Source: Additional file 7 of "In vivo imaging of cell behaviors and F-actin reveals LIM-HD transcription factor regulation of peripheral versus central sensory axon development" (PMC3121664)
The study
The authors film Rohon-Beard (RB) sensory neurons in intact, anaesthetised zebrafish embryos. Each RB neuron normally has ascending and descending central axons running lengthwise in the spinal cord, and one peripheral axon that leaves the cord for the skin. They ask how LIM-HD transcription factors influence axon behaviour and filamentous actin (F-actin).

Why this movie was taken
It is part of the F-actin imaging in embryos with disrupted LIM-HD activity. The embryo was injected with mRNA for DN-CLIM, a dominant negative LIM cofactor, expressed ubiquitously. Mosaic mCherry-UtrCH, driven by the neural -3.1ngn1 element, labels F-actin in individual RB neurons (shown in grey; brighter means more labelled F-actin). Single panel, confocal projection, dorsal-lateral view, anterior left. One frame per minute for about 90 min, 18 to 19.5 hours post-fertilization; clock in minutes. Scale bar 25 µm.

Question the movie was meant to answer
Where and when does F-actin signal appear in an RB neuron when LIM-HD activity is disrupted, and what do the cell's processes do over this period?

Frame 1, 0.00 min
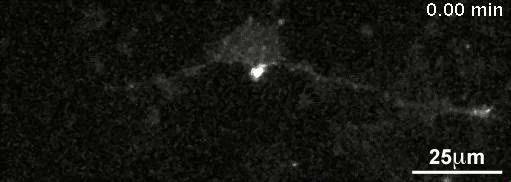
This Rohon-Beard neuron has laid down its two central axons and now holds an intense F-actin focus at its cell body, with no peripheral axon visible. The mCherry-UtrCH probe binds actin filaments through utrophin's calponin-homology domain, so a local bright spot reports concentrated filaments, while the dim soma reflects sparse filaments plus unbound probe. One thin process runs anteriorly and another posteriorly from the ventral side of the soma, as expected for ascending and descending axons. About 65 µm posteriorly, a brighter tip is probably the descending axon's growth cone, where actin polymerization normally drives filopodia and advance, although the faint shaft leaves its link to this cell slightly uncertain.

The brightest F-actin lies on the ventral edge of the soma, near the base of the descending axon. Peripheral axons are known to arise from the soma or from a central axon near it, so this could be an initiation site, but a static frame cannot separate that from a transient protrusion or cortical actin patch.

LIM-HD factors act with CLIM cofactors to control transcription; DN-CLIM blocks that partnership, and in other work this impairs peripheral axon formation. The test is whether this focus persists, moves, or produces a lasting process.

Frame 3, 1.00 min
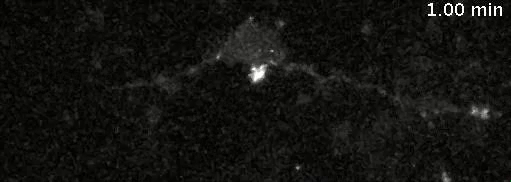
The neuron is remodelling actin at the presumed descending growth cone within a minute, without clear advance. Its UtrCH signal changed from an elongated array, tapering to a posterior point, into two adjacent clumps at about the same position, with only a faint spot just beyond. Growth cones elsewhere assemble and dismantle filopodial bundles on this timescale, so the pointed projection probably retracted, collapsed or swung out of line while actin regrouped behind it. The shaft can now be followed farther from the soma toward this tip, which strengthens the earlier guess that it belongs to this cell.

The ventral somatic focus stays in place and remains the brightest F-actin, but its outline is more irregular, which suggests filament turnover or short protrusions. No process has emerged from it. Small puncta at the base of the ascending axon and in the soma are new, but one frame cannot distinguish brief actin patches from noise.

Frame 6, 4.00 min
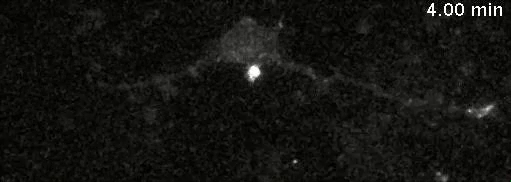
The neuron is consolidating the actin at its ventral soma into a compact focus rather than sending out a process. The forked, irregular UtrCH patch becomes a blunt wedge by 2 min, then a dense, rounded spot by 3 min, with only a small ventral bump at 4 min. Its short projections probably disassembled or were drawn inward, perhaps by myosin-driven contraction, although a protrusion folding back or turning along the viewing axis would look similar. Near-saturated signal prevents judging whether total F-actin rose. Persistence over 4 min favours a maintained actin assembly over a brief cortical flash, but not necessarily axon initiation.

The presumed descending growth cone keeps reshaping: its two clumps align along the axon, then spread into an angled array with a dorsally tilted posterior tip. This suggests filopodial or lamellar reorganization, still without clear net advance. The puncta in the soma and at the ascending axon's base did not persist, so they were transient patches or noise.

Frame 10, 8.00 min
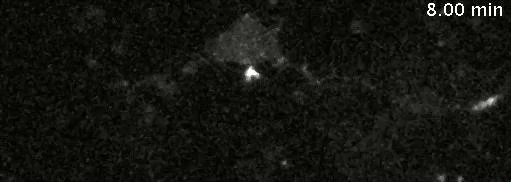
The neuron is re-extending short actin protrusions from the ventral focus, so the compaction in my last note was a reversible phase rather than a lasting consolidation. The UtrCH focus stays round through 5 min, tapers ventrally at 6 min and splits into two limbs at 7 min. By 8 min the ventral limb has shortened and the posterior one is more prominent. These limbs reach only a few micrometres and do not persist, as expected if filament bundles or small lamellae repeatedly assemble and are pulled back. The focus also has a dorsal point directed at the soma, which favours attachment to this cell. Still, nothing has become a peripheral axon.

The presumed descending growth cone gathers its scattered actin into a compact, dorsally tilted bar and shifts posteriorly by roughly 1–2 µm. The ventral focus does not shift posteriorly with it, so this is probably slight advance rather than drift. Actin dynamics at the central axon's tip therefore continue under DN-CLIM.

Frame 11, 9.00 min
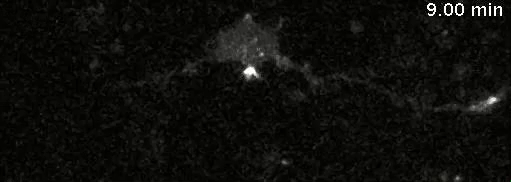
The neuron is redistributing actin within its descending growth cone, with little net advance. The compact UtrCH bar of the previous minute now has its brightest point near the posterior-dorsal tip and a dimmer, tapering tail behind it. This probably reflects filaments concentrating toward the leading side while the rear thins into axon shaft, although one minute cannot separate that from the flicker already seen here.

The descending axon can now be followed, faintly and with small gaps, from the posterior-ventral soma nearly to that tail, which strengthens the link between this growth cone and this cell. The ascending axon is also clearer; because both shafts sharpen together, better signal-to-noise is likelier than sudden actin assembly.

The ventral focus stays in place and still bears only short ventral and posterior limbs, so its turnover has produced no peripheral axon. Small spots at the soma's dorsal apex and posterior-ventral interior may be brief actin patches, but need to persist to count.

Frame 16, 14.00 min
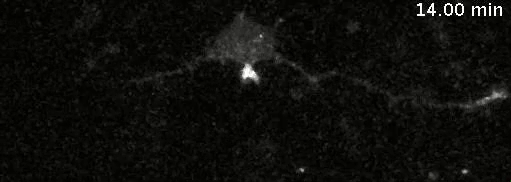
The neuron is now sustaining and slightly enlarging the forked actin protrusion at its ventral side. My 8-min note called its limbs short-lived, but the fork now persists: the posterior limb lengthens at 10 min, partly draws back by 11–12 min, then both limbs are prominent by 14 min, although the fork reaches less than 1 µm farther ventrally. A UtrCH-bright neck joins the fork to the soma at 13–14 min, strengthening the case that it belongs to this cell. Repeated assembly and withdrawal probably hold it in place; a peripheral axon has still not grown out.

The descending axon's shaft is now traceable almost continuously from soma to growth cone, so that link looks secure. The growth cone's actin stretches along the axon and its front gains about 2 µm on the soma. Roughly half of that gain is hidden because the whole cell drifts anteriorly within the field, as bright specks outside it also do, so this is steady slow advance rather than a pause. It is nearing the field's edge.

Puncta inside the soma change position and number each minute, consistent with brief actin patches or moving probe-labelled vesicles. A faint dorsal-posterior spike persists without lengthening.

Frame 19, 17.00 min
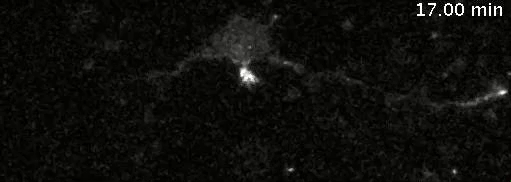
The neuron is rebuilding its ventral actin protrusion one limb at a time, so the two-limbed fork I called sustained was only a phase of its turnover. Both limbs sharpen into an open V by 15 min, with the neck flaring onto the soma. At 16 min the anterior limb fades while the posterior one stays thick and bright, and by 17 min the UtrCH signal is a ragged wedge with a hazy ventral fringe. Filaments were probably disassembled in one limb while they persisted in the other, with the fringe perhaps a thin lamella, although tilting out of focus could mimic limb loss. The protrusion reaches only about 1 µm farther from the soma, and no peripheral axon forms.

A short stretch of the descending axon near the soma brightens from 15 to 17 min, perhaps a local actin patch; no branch emerges there. The growth cone splays at 16 min, then narrows to a bright posterior tip. It barely moves in the field, but the cell drifts anteriorly by about 1 µm, so the axon has lengthened by about that much and its slow advance continues.

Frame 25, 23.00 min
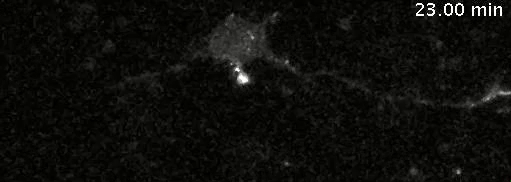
The neuron has folded its ventral protrusion back into a compact knob on a narrow stalk, so actin is still cycling there rather than building an axon. The limbs are distinct again at 18–19 min, with a neck flaring onto the soma. They merge into a rounded mass at 20 min, and from 21 min UtrCH separates into a bright distal part and a smaller proximal one, which by 23 min is a small spot on a thinned neck. Filaments in the limbs and neck were probably disassembled or drawn into the knob, although a tilt in depth could also hide them. The knob lies no clearly farther from the soma, and no peripheral axon has formed.

The descending growth cone, by contrast, advances: its tip gains at least 2 µm on the soma and leaves the field from about 20 min, while short side projections appear, probably filopodia. Central axon extension therefore continues under DN-CLIM. Puncta in the soma remain changeable. The dorsal-posterior spike lengthens by roughly 3 µm between 18 and 23 min, becoming a process about 6 µm long; short, dynamic apical protrusions are common on young Rohon-Beard neurons (PMC9596160), so this need not be an axon.

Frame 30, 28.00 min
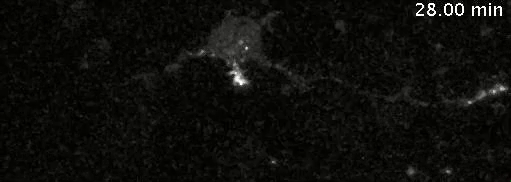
The neuron is probing from its ventral actin knob with thin protrusions, but it does not keep them. The proximal and distal UtrCH spots join by 24 min, a ventral spike about 2–3 µm long appears at 25 min, and by 26 min a second, posterior-ventral point accompanies it. Both have largely gone by 27 min, and at 28 min actin is spread as a ragged mass along a thickened neck toward the soma. The spikes were probably filopodia-like bundles that polymerized and were then dismantled or pulled back; tilting in depth could hide them too. Extension is possible here, but it is not stabilized into a peripheral axon.

The descending growth cone becomes beaded from 25 min, and its bright actin ends just inside the field by 27–28 min. Most of that apparent retreat comes from the whole cell drifting anteriorly: the actin front keeps its distance from the soma to within about 1 µm. The axon has therefore paused rather than clearly withdrawn, after a gain of about 9 µm since the start. A small patch brightens at the ascending axon's base at 27–28 min, without branching.

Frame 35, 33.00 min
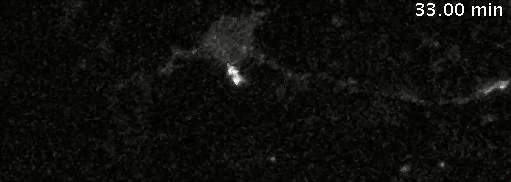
The neuron is shifting actin toward the base of its ventral protrusion without lengthening it. UtrCH is concentrated in a distal knob on a thin neck at 29 min. At 30 min a short limb curves from the neck along the soma's underside, but it has gone by 31 min, when the protrusion is a straight bar with a small posterior spur. The spur is also lost by 32 min, and by 33 min two dense clumps abut, the proximal one close to the soma. Filaments were probably assembled or drawn back into the neck as the side projections collapsed. The distal end gains no distance from the soma, so half an hour of turnover has yielded no peripheral axon.

The descending growth cone resumes its advance. Its beaded actin becomes a smoother band whose front stays at or just inside the field's edge while the cell drifts anteriorly by 1–2 µm, so the axon lengthens by about 2 µm. This makes the halt of 27–28 min a brief pause. The bright soma puncta and ascending-axon patch of 28 min faded, so they were transient.

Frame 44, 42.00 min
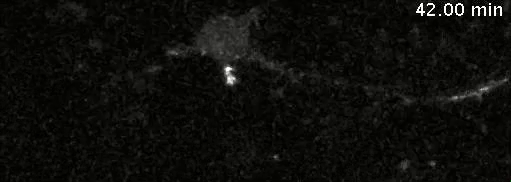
The neuron is sprouting thin actin projections from the base of its ventral protrusion, then losing them within minutes. The proximal UtrCH clump flares at 35 min and by 36 min bears several fine spikes radiating toward and along the soma's underside, while the distal knob stays compact. At 37 min the spikes have broken into separate puncta; by 39 min actin forms a short bar, and by 41–42 min two clumps again. The spikes were probably filopodia-like bundles that polymerized and were rapidly dismantled. The persistent knob suggests a longer-lived filament store, with the faster turnover now at its base. The protrusion moves slightly anteriorly with the soma but reaches no farther ventrally, so there is still no peripheral axon.

The descending growth cone bears short dorsal projections at 35–36 min and clearly crosses the field's edge at 38 min. Its actin then narrows into a thin band that runs along the axon and fades within about 1 µm of the edge by 40–42 min. The front may have thinned while it paused, or a dim growth cone may lie just outside the field; these frames cannot separate the two.

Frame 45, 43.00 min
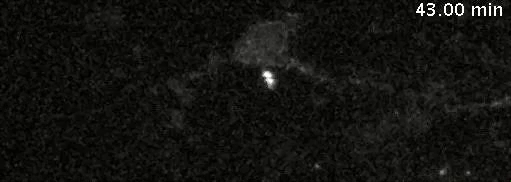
The neuron is holding its ventral actin protrusion as a short, compact store, with no outgrowth this minute. The soma, knob and unrelated bright specks all move posteriorly together by roughly 11 µm, so the embryo moved or the field was re-centred; the cell did not migrate. Relative to the soma, the knob stays in place. Its two UtrCH clumps now nearly merge into a smooth, tapering wedge that is slightly shorter at most, which probably reflects filaments packing together between bouts of spike formation, although a small focal change could also smooth them. No side spikes and no peripheral axon are present.

Both central axons look fainter, and the ascending-base patch has dimmed. I would not read this as actin loss, because the focal plane may have changed with the shift, and the brightest descending stretch has largely moved beyond the field. The descending growth cone is therefore even less accessible now, and its progress cannot be judged from this frame.

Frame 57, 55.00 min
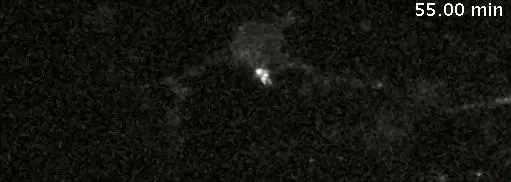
The neuron is loosening its ventral actin store into a broader, patchy array, then gathering it again close to the soma, without making an axon. The UtrCH wedge narrows to a bar by 45 min. At 47 min it is compact, with a thin arc along the soma's underside that does not last. From 49 to 53 min it broadens into a mottled fan with short lobes, dimmer at its peak, and by 55 min it has narrowed to an oblique row of clumps. Dense bundles were probably opened into a looser network and then repacked, although a focal change could also lower the peak. The gap to the soma closes at 53–55 min, so the protrusion is drawn in or its base has thickened; its distal end has not advanced.

The descending axon carries changeable bright patches, near the field's edge at 51–53 min and mid-shaft at 55 min. These are probably local filament assembly, with no lasting branch. The dorsal-posterior spike flickers but stays short.

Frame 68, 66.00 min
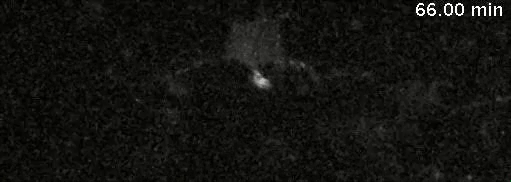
The neuron is still recycling actin within its short ventral protrusion, and the stalk has drawn out again without becoming an axon. By 57 min the UtrCH clumps have packed into a wedge with a small posterior-ventral spur and a thin strand curving along the soma's underside. The strand is gone by 59 min and the spur shrinks. At 61 min actin forms a zigzag of two clumps below a faint, tapering neck, then lengthens into an oblique bar by 64–66 min. The closer contact with the soma at 55 min was therefore temporary. The distal end gains about 1 µm at most, within its earlier fluctuations.

The focus loses about a third of its signal across this period, mostly between 57 and 62 min, and stays smooth at 66 min. The soma hardly dims over the same minutes, so bleaching explains little of it; filaments are probably fewer or less densely packed, although a focal change could contribute. The far descending axon also fades from about 59 min. Small patches appear at that axon's base at 62 min and farther along it at 66 min, probably brief local assembly; no branch follows.

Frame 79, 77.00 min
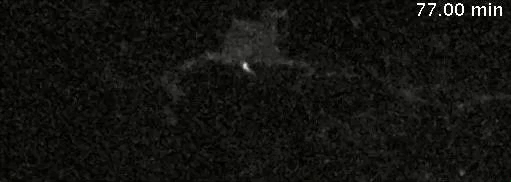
The neuron is now dismantling its ventral protrusion. At 68 min the protrusion still sends out short spikes, and at 70–71 min it is a clumped, then forked mass close against the soma. It loses its side projections by 73 min, thins to a dim rod by 75 min, and by 77 min is a small bright spot at the soma's edge with a faint tail. Its reach below the soma falls by roughly 40%, beyond its earlier fluctuations. Filaments were probably depolymerized or drawn back faster than they were replaced, so the knob I called a longer-lived store was not permanent. A tilt in depth could contribute, but general bleaching is a poor explanation because the ascending axon becomes clearer over the same minutes.

That axon's base brightens at 73–75 min, perhaps through local filament assembly, without a clear new branch there. Both central axons remain, whereas the ventral site has yielded no peripheral axon. The dorsal-posterior projection looks broader from 70 min but stays short.

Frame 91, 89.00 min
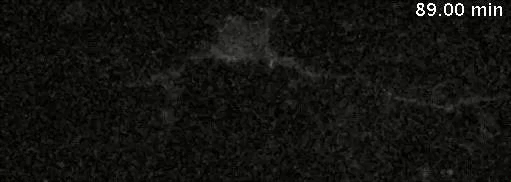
The neuron has finished dismantling its ventral protrusion, and its remaining actin activity now appears as brief patches along the descending axon's base. The UtrCH focus thins by 79 min, dims sharply by 81 min and is a faint spike at 83 min. From 85 min only weak spots remain along the soma's ventral edge. Filament disassembly probably outpaced assembly until nothing was left to sustain the protrusion; withdrawal into the soma or out of focus could contribute, but bleaching fits poorly because the soma keeps its brightness and both axons remain visible.

Short ventral projections appear on the proximal descending axon at 80–83 min, partly overlying a faint background patch, then fade. A separate patch nearer the soma brightens at 85–87 min and leaves only a tiny spike at 89 min, so none has become a branch. The ascending axon's proximal part stays bright to about 84 min, then dims. Its far part becomes traceable again by 87–89 min, but reaches no farther from the soma than it did in the first minutes, so this is probably recovered visibility rather than extension. Both central axons persist, yet about 90 min of actin turnover produced no visible peripheral axon. That is consistent with DN-CLIM permitting actin assembly but not sustained outgrowth, but in the companion wild-type movie comparable protrusions also turn over for about 90 min before a lasting axon grows, so this window alone cannot show failure.

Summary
This Rohon-Beard neuron maintains its central axons, with measurable growth of the descending one, while actin at another site near its soma assembles repeatedly without building a lasting process. At 0 min UtrCH, which binds F-actin, marks a ventral focus at the soma and the descending growth cone. The focus forks at 7–19 min, rounds into a stalked knob by 23 min, sends out a 2–3 µm spike at 25 min and fine basal spikes at 36 min, then repacks by 43 min. It never reaches more than about 8 µm below the soma. It loosens at 49–53 min, reforms, loses about a third of its signal by 63–66 min, shrinks to a spot by 77 min and is essentially gone by 85–89 min. The soma's brightness barely changes from 43 min on, so bleaching does not explain the loss. Filaments probably polymerize and are then dismantled or pulled back, though movement in depth could hide some changes.

The growth cone gains about 9 µm on the soma by 28 min and about 11 µm by 33 min, with a brief pause at 27–28 min. It reaches the field's edge from about 20 min and can no longer be followed after 43 min. Both central axons remain at 89 min.

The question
The movie answers this partly. With DN-CLIM present, F-actin is concentrated at a ventral protrusion for about 75 min (0, 9, 28 and 43 min) and at the descending growth cone while it can be seen (0 to about 36 min). Weaker patches come and go along both axons and in the soma. The ventral protrusion extends and withdraws over a few micrometres, then disappears (77–89 min). The descending axon advances, and no recognizable peripheral axon forms.

The companion movies set the scale. In the wild-type cell, branched, actin-rich ventral protrusions reaching roughly 10–15 µm turn over from about 78 to 170 min of its clock before one becomes a long peripheral axon. In another DN-CLIM cell, F-actin stays along the soma's ventral edge for 300 min without an axon. So repeated turnover is not itself abnormal; what differs here is that the protrusion stays smaller and then vanishes. F-actin accumulation was not sufficient for outgrowth in this window. One cell cannot show that DN-CLIM caused this, that this was a peripheral initiation site, or that an axon would not form later.

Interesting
1. The ventral protrusion alternates between compact knobs and spikes. This could reflect filopodia-like bundles assembling and then collapsing because microtubules do not stabilize them. The remodelling is clear; its mechanism is a guess. Imaging UtrCH with EB3, and altering myosin II or microtubule stability, would test it.

2. As the ventral focus shrinks, the ascending axon's base brightens (73–84 min) and short-lived actin patches and projections appear at the descending axon's base (80–89 min). The cell may be shifting its protrusive activity, but similar patches occurred earlier, so confidence is low. Longer movies, with local ablation of the focus or photoconversion of labelled actin, could test for a link.

3. A dorsal-posterior spike at the soma lengthens to about 6 µm by 23–25 min, then becomes a shorter, tapering corner that broadens from about 70 min. Short, dynamic apical protrusions are common on Rohon-Beard neurons at 18–24 hours (PMC9596160), so it may be one of these; a retained neuroepithelial attachment or overlap from another cell is also possible. I am moderately sure it persists, but unsure what it is. Single-cell membrane labelling in three dimensions, followed for hours in DN-CLIM and control embryos, would identify it.

